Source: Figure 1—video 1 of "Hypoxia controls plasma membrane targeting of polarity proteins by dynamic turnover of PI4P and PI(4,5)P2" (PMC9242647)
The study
The authors use live imaging in Drosophila ovaries and in cultured human cells to ask how low oxygen and low ATP affect two phosphoinositide lipids of the plasma membrane, PI4P and PIP2 (PI(4,5)P2), and proteins that bind the membrane by charge.

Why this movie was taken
It is part of the basic description, without RNAi knock-down. Ovaries dissected from adult females are mounted in halocarbon oil on an air-permeable membrane in a small gas chamber, and the follicular epithelial cells are filmed by confocal microscopy. The chamber is flushed with 0.5% O2/99.5% N2 (hypoxia), then with normal air (reoxygenation). The same cells express both sensors: left panel, P4M×2::GFP (green), which binds PI4P; right panel, PLC-PH::RFP (magenta), which binds PIP2. The printed clock (h:min:s) runs from 00:00:00 to 01:14:10; it is white in the first frame and blue in the last. The exact time of the gas switch is not stated, and no scale bar is visible in the first and last frames.

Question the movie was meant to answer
Does the distribution of each sensor in the cell change during hypoxia and reoxygenation, and how do the two sensors compare in timing?

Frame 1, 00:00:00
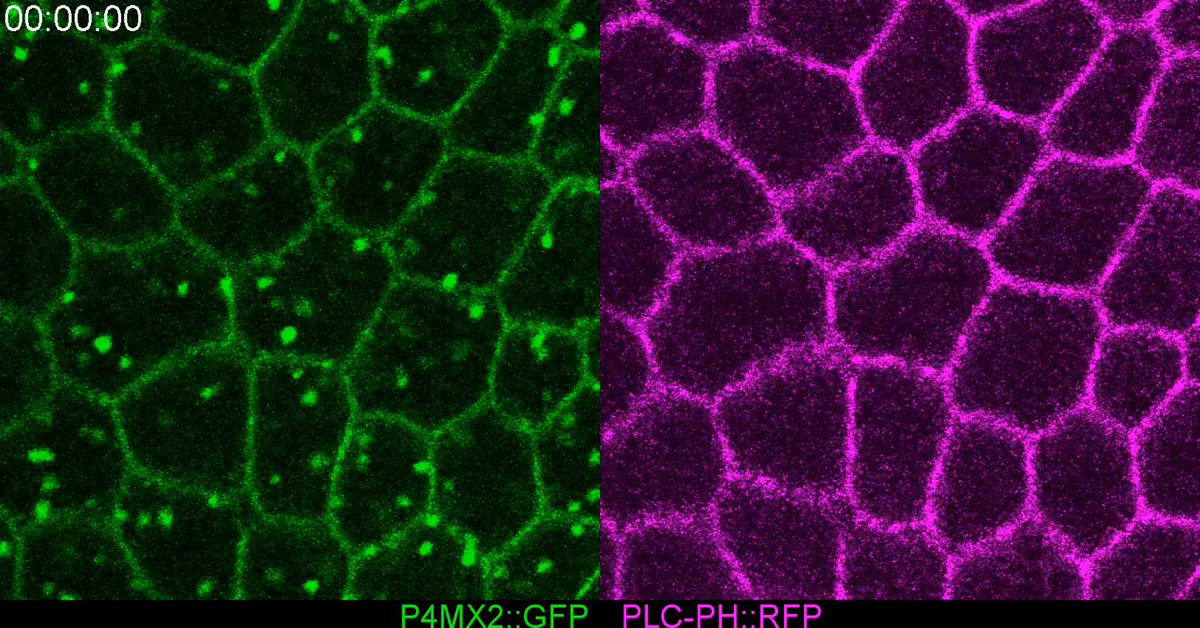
The follicular epithelium is a single sheet of polygonal cells that encloses the germline of each egg chamber, and here its cells maintain two phosphoinositide pools. In other work, PI4-kinases make PI4P from PI, and PIP5-kinases phosphorylate PI4P to PIP2. Both steps use ATP, while phosphatases and phospholipase C remove the lipids, so a steady level needs continuous resynthesis. These lipids also supply much of the negative charge on the inner plasma membrane that holds polybasic proteins there. Low oxygen should reduce mitochondrial ATP production, so the experiment asks whether the two pools survive, and in what order they fall and recover.

At the start, both pools look intact. PLC-PH::RFP is concentrated in a continuous network along the cell borders, each formed by two apposed membranes, with little in the cytosol, so PIP2 is plentiful and largely confined to the plasma membrane. P4M×2::GFP marks the same borders more weakly and also bright intracellular puncta, probably Golgi stacks (dispersed in fly cells) or endosomes carrying PI4P. The dark cell interiors indicate that most of each sensor is membrane-bound. Because the sensors differ in affinity and expression, their brightness does not compare the amounts of the two lipids. This pattern is the baseline, probably before hypoxia has taken effect.

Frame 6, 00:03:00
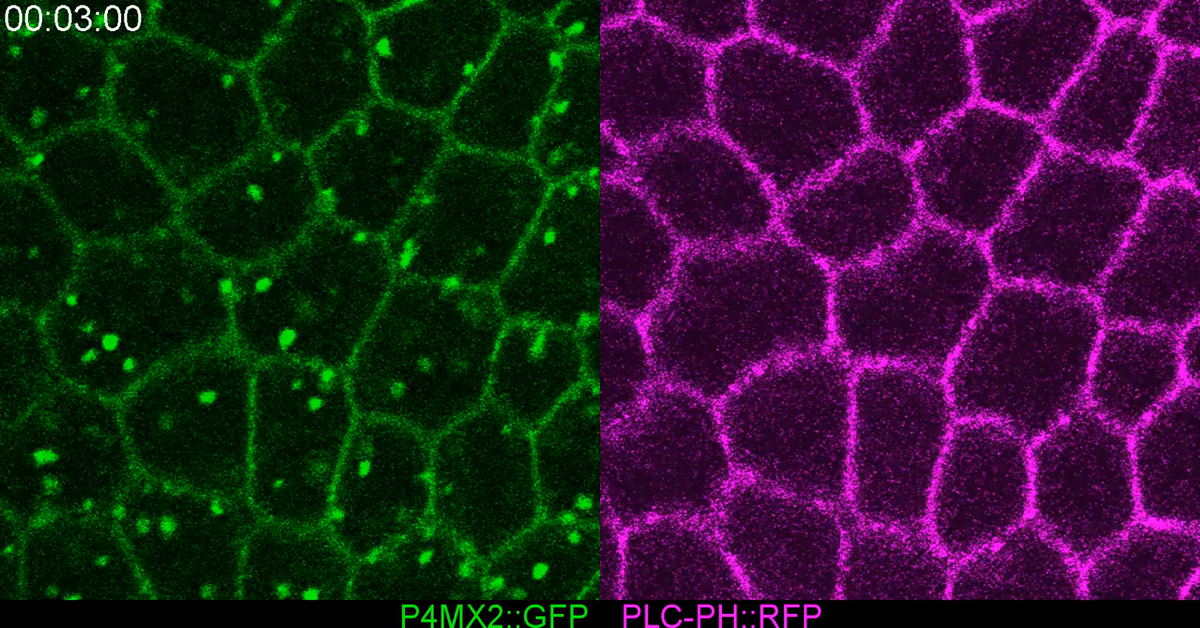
Both lipid pools hold steady over these three minutes, so the follicle cells are probably still making PI4P and PIP2 as fast as they lose them. PLC-PH::RFP still outlines every cell, and P4M×2::GFP still marks the same borders. Neither sensor builds up in the cytosol, where it would go if its lipid were lost. Slight fuzziness of some PIP2-rich borders varies from minute to minute and fits small focus shifts or tilted membranes better than sensor release.

Only the PI4P-bearing organelles visibly rearrange. Several puncta shift, appear or vanish between minutes, while others, including large ones in the central cells, stay nearly in place. This suggests a mix of mobile carriers, probably endosomes, and more anchored Golgi stacks, though movement through the optical section would look similar. Either hypoxia has not begun, or ATP has not yet fallen far enough to limit lipid synthesis; the frames cannot tell which.

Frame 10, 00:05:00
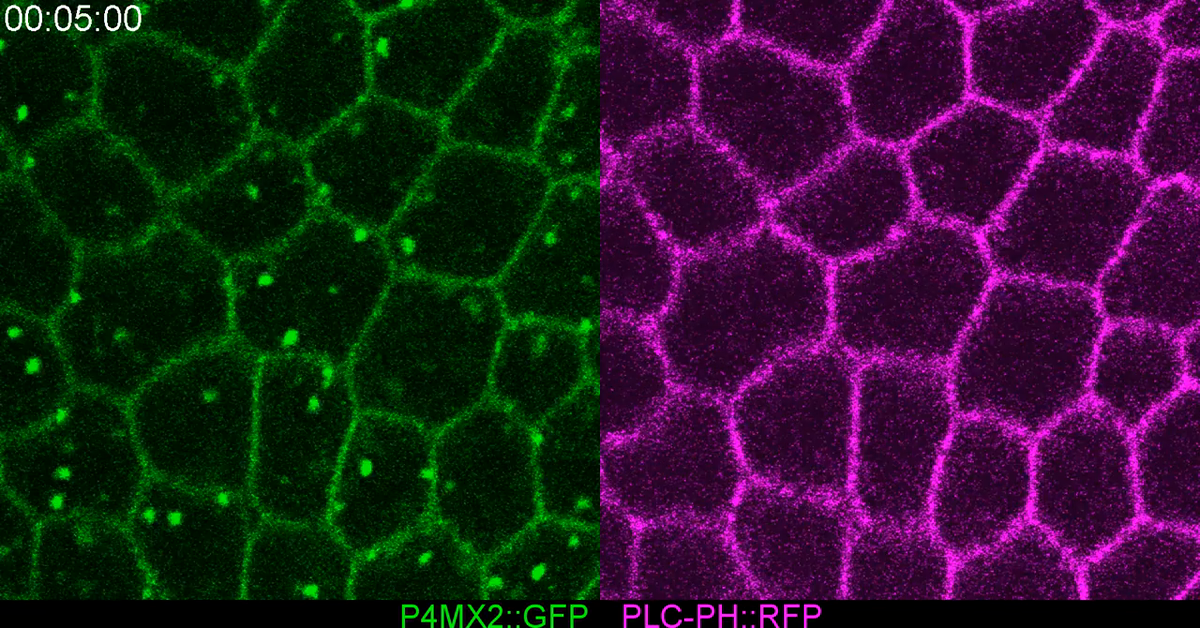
The follicle cells still hold both lipid pools at the plasma membrane, but their organelles are probably starting to lose PI4P. PLC-PH::RFP remains a continuous border network and P4M×2::GFP still outlines the same cells, with no rise of either sensor in the cytosol. The balance between phosphoinositide synthesis and breakdown is therefore intact at the surface.

The P4M×2::GFP signal in puncta falls by about a quarter in these two minutes, and in every part of the field. A cluster in one large cell largely disappears, while several large puncta in the central cells persist nearly in place. Borders shift slightly in both channels and bright puncta appear in one neighbouring cell, so a small tilt brings some different organelles into the optical section. The P4M×2::GFP borders do not weaken, however, so a loss of focus is unlikely to explain the whole fall. Two minutes is too short to be sure that it will last.

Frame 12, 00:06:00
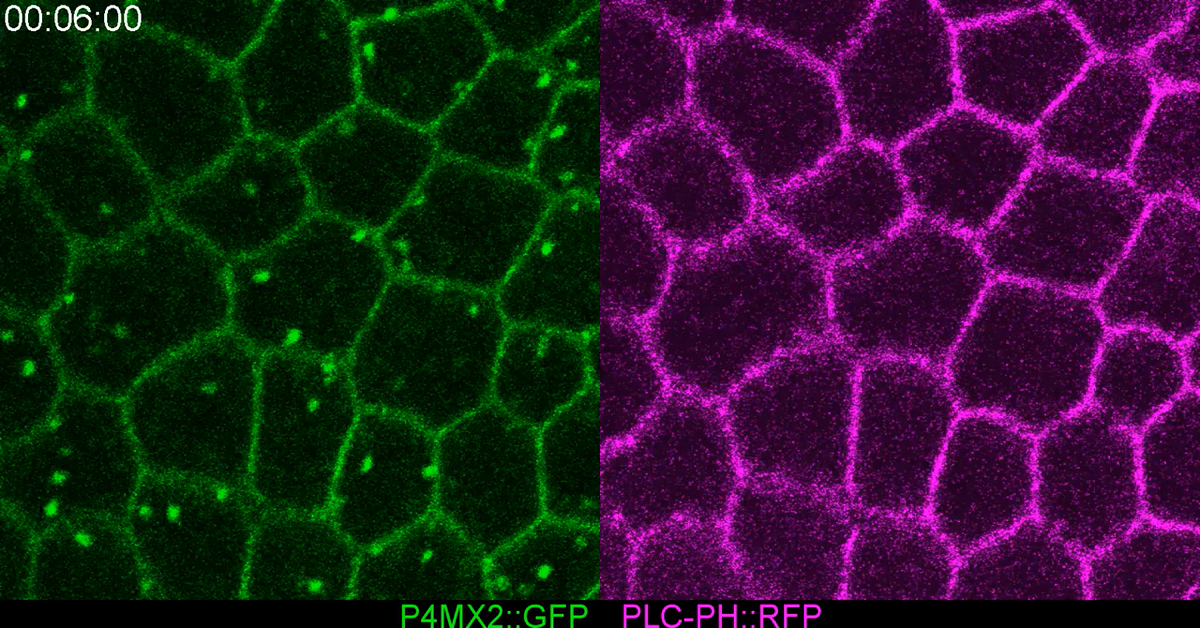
The follicle cells continue to lose PI4P from their organelles while they keep both lipids at the plasma membrane. The P4M×2::GFP signal in puncta drops by almost another fifth in this minute, to little more than half of its starting value. Most cells share the fall: one punctum near a central cell junction now appears as smaller spots, although the large anchored puncta in the central cells persist and those along one side of the field have faded less.

Borders toward one side shift together in both channels, so a slight tilt probably removes some organelles from the section. It cannot account for a fall that has now continued for three minutes while the P4M×2::GFP borders stay as bright. Slower PI4P synthesis on organelles, with removal continuing, is more likely.

PLC-PH::RFP still marks a continuous border network. Its faint speckle inside some cells is no larger than the earlier minute-to-minute variation, so PIP2 loss is not shown, and ATP-dependent synthesis at the plasma membrane is probably still close to matching breakdown.

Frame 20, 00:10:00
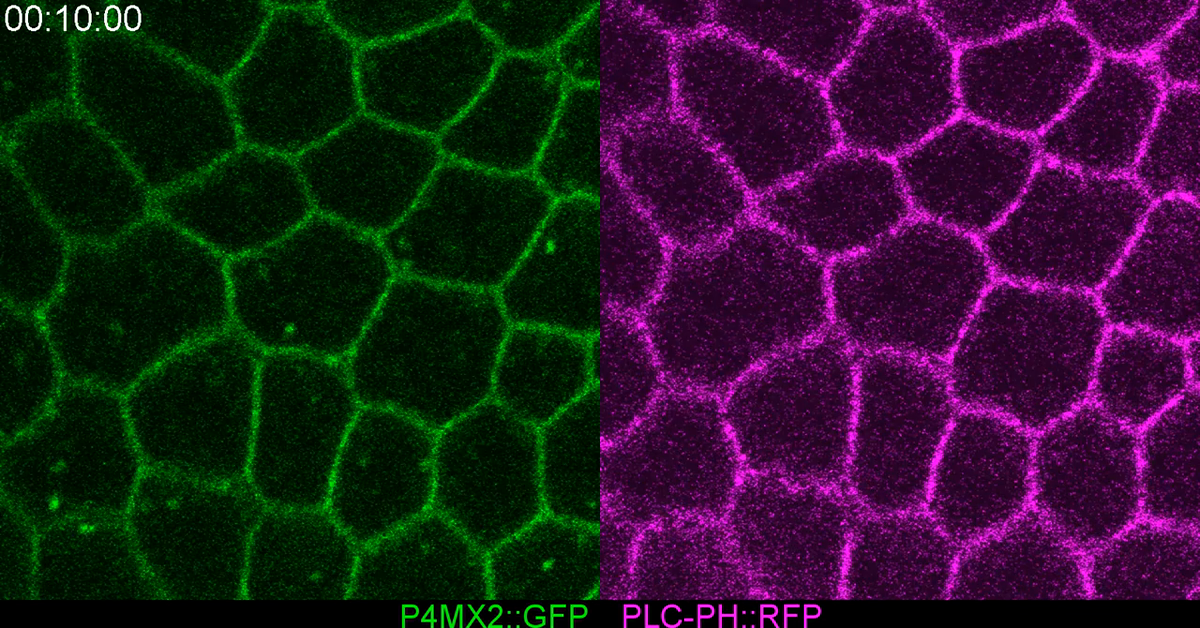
The follicle cells now lose most of the PI4P left on their internal organelles, while both lipids remain at the plasma membrane. The decline that had already removed nearly half of the P4M×2::GFP punctum signal by 00:06:00 continues minute by minute, and by 00:10:00 only a few weak puncta remain. The large anchored puncta in the central cells fade in place, and cells across the field lose theirs while the borders keep their layout, so a focus shift is now an unlikely explanation.

P4M×2::GFP outlines every cell about a tenth more strongly than at the start, probably because sensor freed from organelles rebinds PI4P at the plasma membrane. That border gain need not mean more PI4P there. PLC-PH::RFP remains continuous, without a clear cytosolic rise; its border contrast is about a tenth lower than at the start, too little to separate PIP2 loss from bleaching.

The likely cause is falling ATP: organelle PI4-kinases may slow while PI4P removal, by phosphatases such as Sac1 or by lipid transfer, continues. Why this pool goes first, and when hypoxia began, the frames cannot show.

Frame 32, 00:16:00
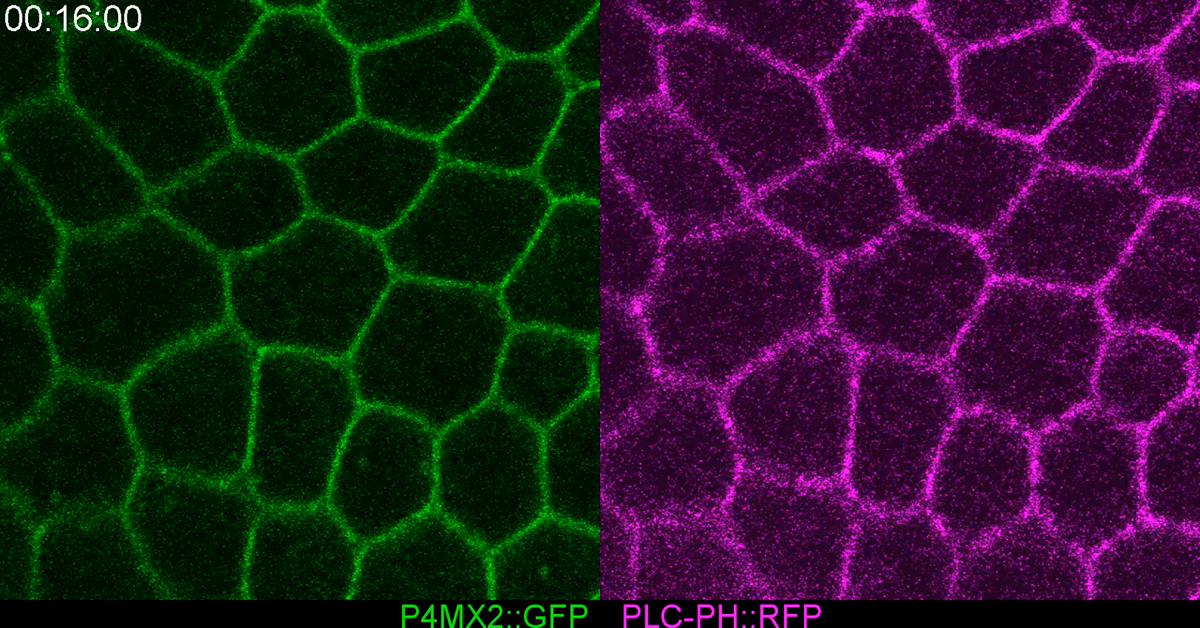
The follicle cells finish emptying their organelles of sensor-detectable PI4P and begin to show a measurable fall in plasma-membrane PIP2, while PI4P there holds. The few remaining P4M×2::GFP puncta fade at different times: the one in a central cell is gone within about three minutes, another near a cell border lasts past 00:14:00, and almost none stand out by 00:16:00. Most of the loss therefore came earlier, followed by a slow tail, perhaps because individual organelles differ in PI4P content or turnover.

P4M×2::GFP still marks every border, slightly more strongly than at the start, so bleaching would not explain the selective loss of puncta. In other work, separate kinases supply the two pools, with PI4KIIIα (PI4KA) making the main plasma-membrane pool (PMC11661448). That supply may still be running, or plasma-membrane PI4P may simply turn over more slowly; transfer of PI4P from organelles is also possible.

PLC-PH::RFP remains a continuous network, but its border contrast slips from about nine tenths to eight tenths of the starting value, in every cell measured. The sharp P4M×2::GFP borders make defocus unlikely. The cytosol does not yet brighten, so RFP bleaching may account for part of the fall.

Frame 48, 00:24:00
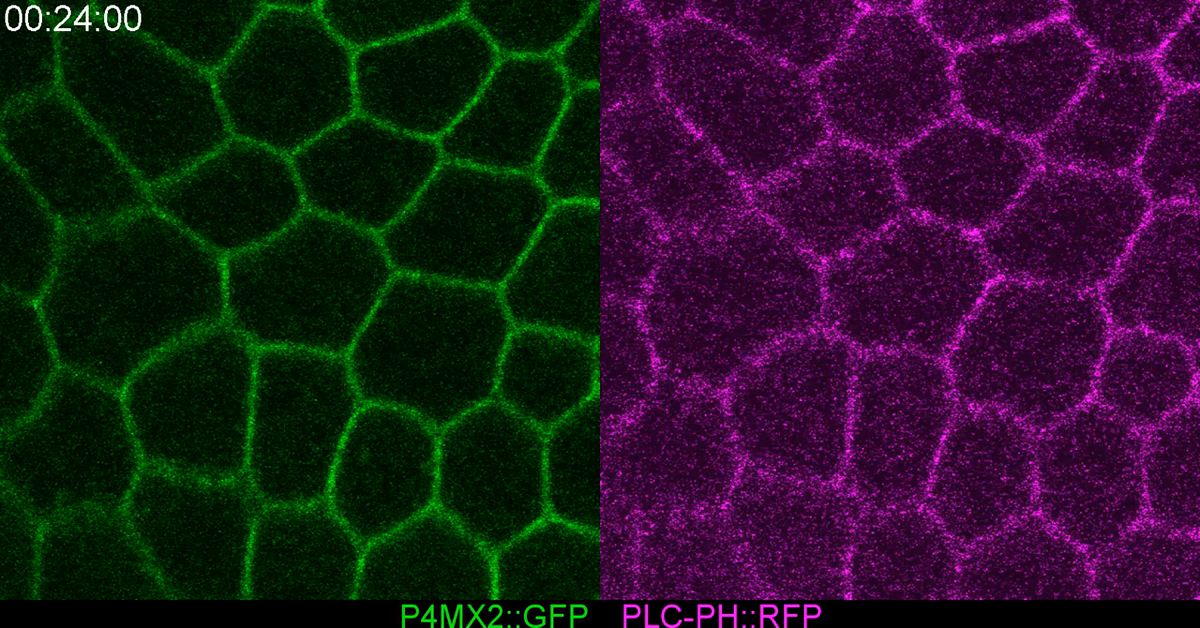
The follicle cells are now clearly losing PIP2 from the plasma membrane while PI4P there holds. PLC-PH::RFP borders keep weakening across the field, from about 70% of their starting contrast at 00:18:00 to about half at 00:24:00, when they are faint and grainy. P4M×2::GFP outlines the same borders almost as strongly as before, so loss of focus cannot explain the difference. The cell interiors do not dim in step with the borders and brighten slightly at the end of the interval, which favours sensor release over RFP bleaching, although background noise leaves some bleaching possible; recovery in air would be the better test.

Sensor-detectable PI4P persists at the membrane, so a shortage of substrate is probably not what limits PIP2. More likely, falling ATP slows PIP5-kinase while 5-phosphatases or phospholipase C continue; 5-phosphatases would return PIP2 to PI4P and help sustain that pool. The order so far is organelle PI4P first, then plasma-membrane PIP2, which is reduced but not gone.

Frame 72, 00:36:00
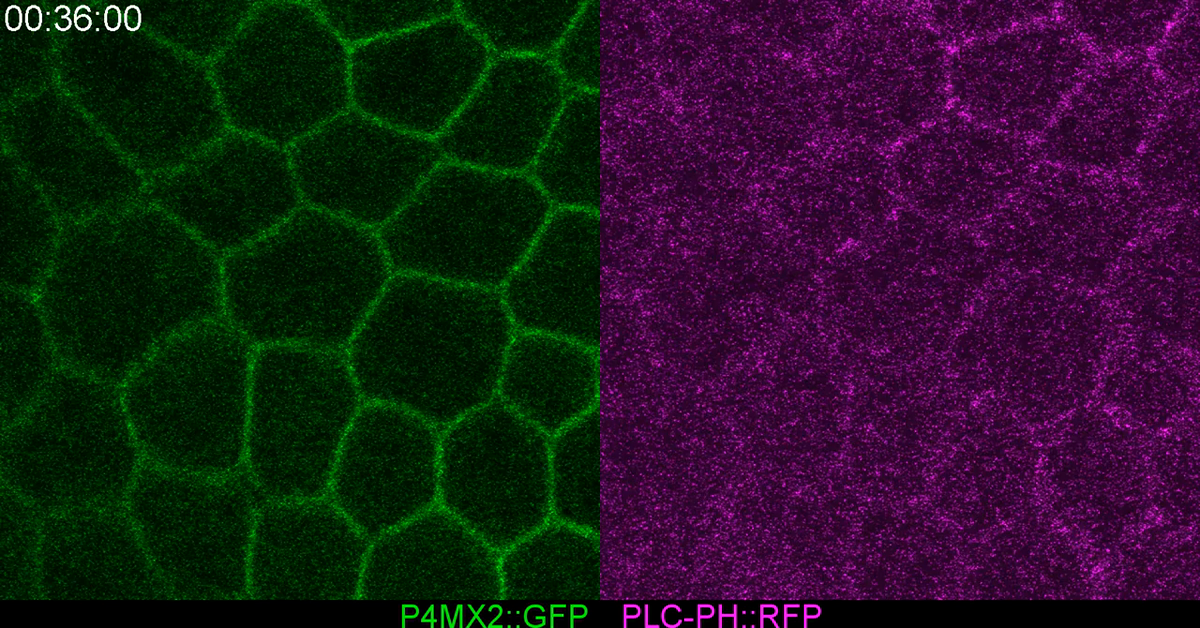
The follicle cells have now lost most of their sensor-detectable plasma-membrane PIP2, and plasma-membrane PI4P has begun to follow. PLC-PH::RFP borders weaken steadily and break up between 00:32:00 and 00:34:00. By 00:36:00 about a fifth of their starting contrast is left, with fragments surviving mainly in one group of neighbouring cells. Cell interiors become slightly brighter, which strengthens the case for sensor release into the cytosol over bleaching. The uneven timing may reflect differences in ATP or oxygen between cells, though borders are also softer where the sheet is probably tilted.

P4M×2::GFP still outlines every cell, so the membranes are intact and PI4P outlasts PIP2. Its border contrast declines from about 00:28:00 and is down by roughly a third from its peak by 00:36:00, while the interiors brighten. Sensor is therefore leaving this pool too, as expected if PI4KIIIα is also becoming short of ATP.

Continued PIP2 breakdown with too little PIP5-kinase activity remains the likeliest cause of the PIP2 loss. PLC-made IP3 can also pull this sensor off the membrane (PMC4712823), so some PIP2 may remain undetected.

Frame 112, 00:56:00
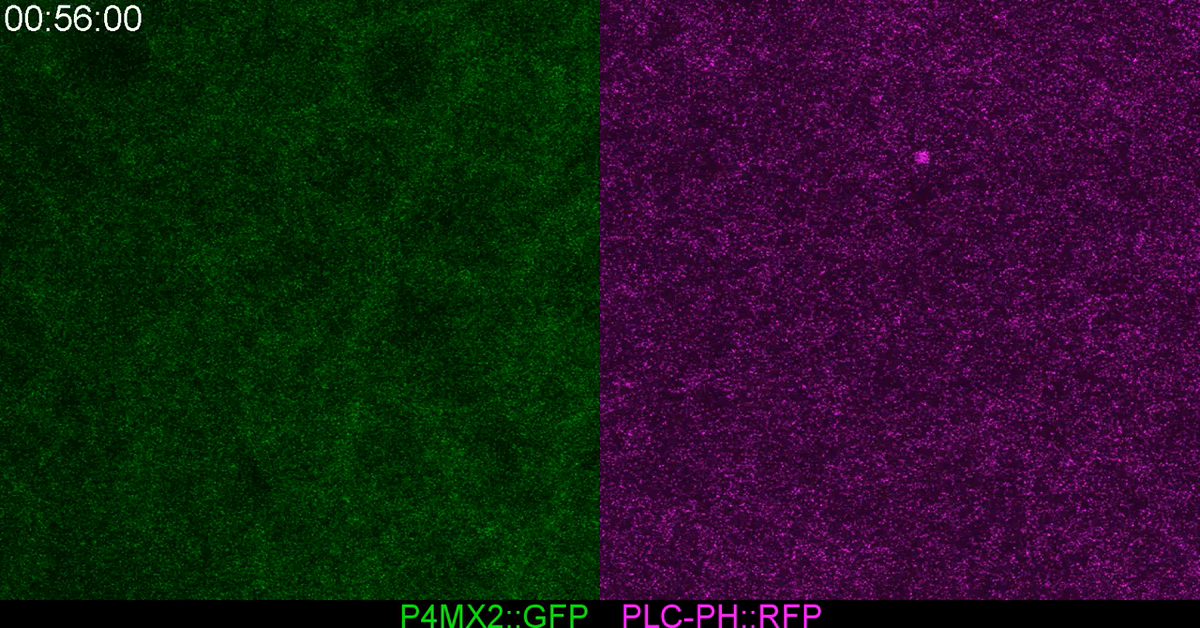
The follicle cells now lose their last detectable plasma-membrane pool, PI4P. The decline of the P4M×2::GFP borders that began near 00:28:00 continues steadily: contrast is about half of the starting value at 00:42:00 and about a third at 00:46:00, then tails off until only faint outlines remain at 00:52:00. The interiors brighten as the borders fade, and by 00:56:00 the sensor is a nearly even haze. That points to release into the cytosol rather than bleaching or simple focus loss. Cells on the side that kept PIP2 longer generally keep PI4P a few minutes longer too, perhaps because their ATP falls later, although tilt may contribute.

The last PLC-PH::RFP border fragments disappear between 00:42:00 and 00:46:00. Every cell measured reaches half-loss of PIP2 some 10–20 minutes before half-loss of plasma-membrane PI4P. The order is thus organelle PI4P, plasma-membrane PIP2, then plasma-membrane PI4P. Probably PI4KIIIα can no longer replace PI4P, while the supply from PIP2 dephosphorylation has run out.

One PLC-PH::RFP spot brightens from 00:42:00 without a P4M×2::GFP partner; it may be a sensor aggregate. No recovery is visible, so whether the cells can rebuild either lipid remains open.

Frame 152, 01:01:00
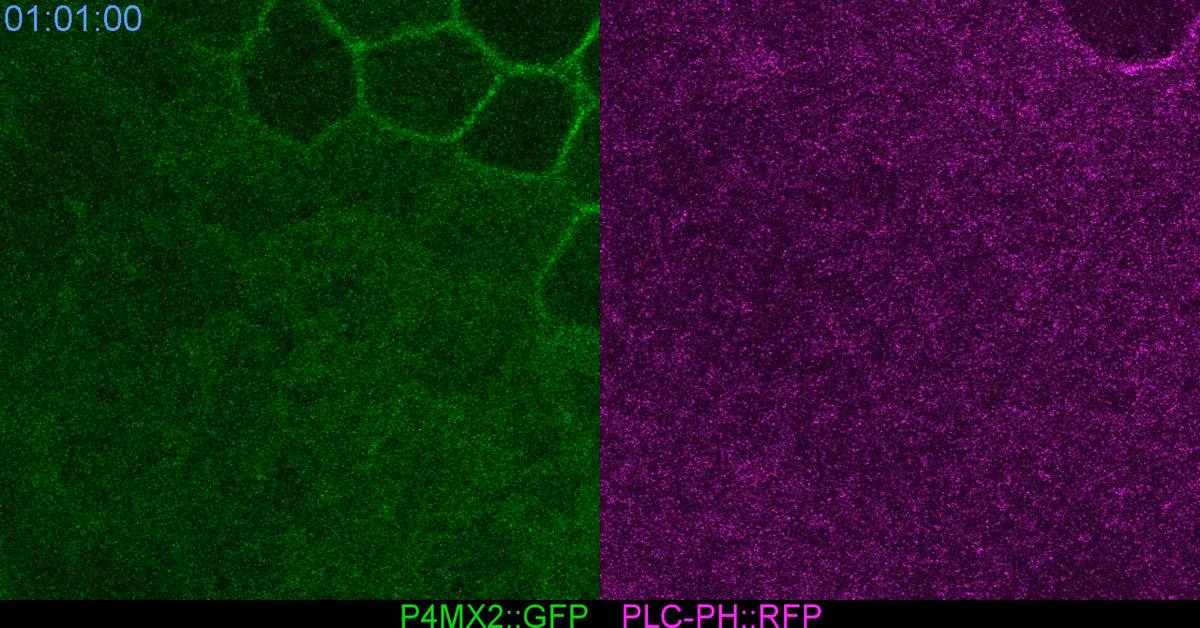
The first follicle cells are rebuilding their plasma-membrane phosphoinositides, PI4P before PIP2. The printed clock's style changes between 00:57:00 and 00:58:00, probably marking the return of air. Both sensors stay diffuse until one cell begins to clear its P4M×2::GFP haze at about 00:59:20 and shows a border by 00:59:40. Its neighbours follow by 01:00:20, another cell farther along the edge of view by 01:00:50, and by 01:01:00 the first group has sharp borders and dark interiors, so released sensor has moved back from cytosol to membrane within about a minute. In the first cell the PLC-PH::RFP haze starts to clear at 01:00:30 and a border forms by 01:00:50, roughly 70 seconds after PI4P; at 01:01:00 no other cell has a PIP2 border.

This argues strongly that the earlier losses were reversible sensor release, not bleaching or cell death. Restored ATP probably lets PI4KIIIα remake PI4P, which PIP5-kinase then converts to PIP2, although differences in sensor affinity could contribute to the lag.

Recovered cells directly abut cells whose sensor is still cytosolic, suggesting that each cell crosses its own ATP threshold; uneven oxygen delivery may explain the patch. Organelle PI4P puncta have not reappeared.

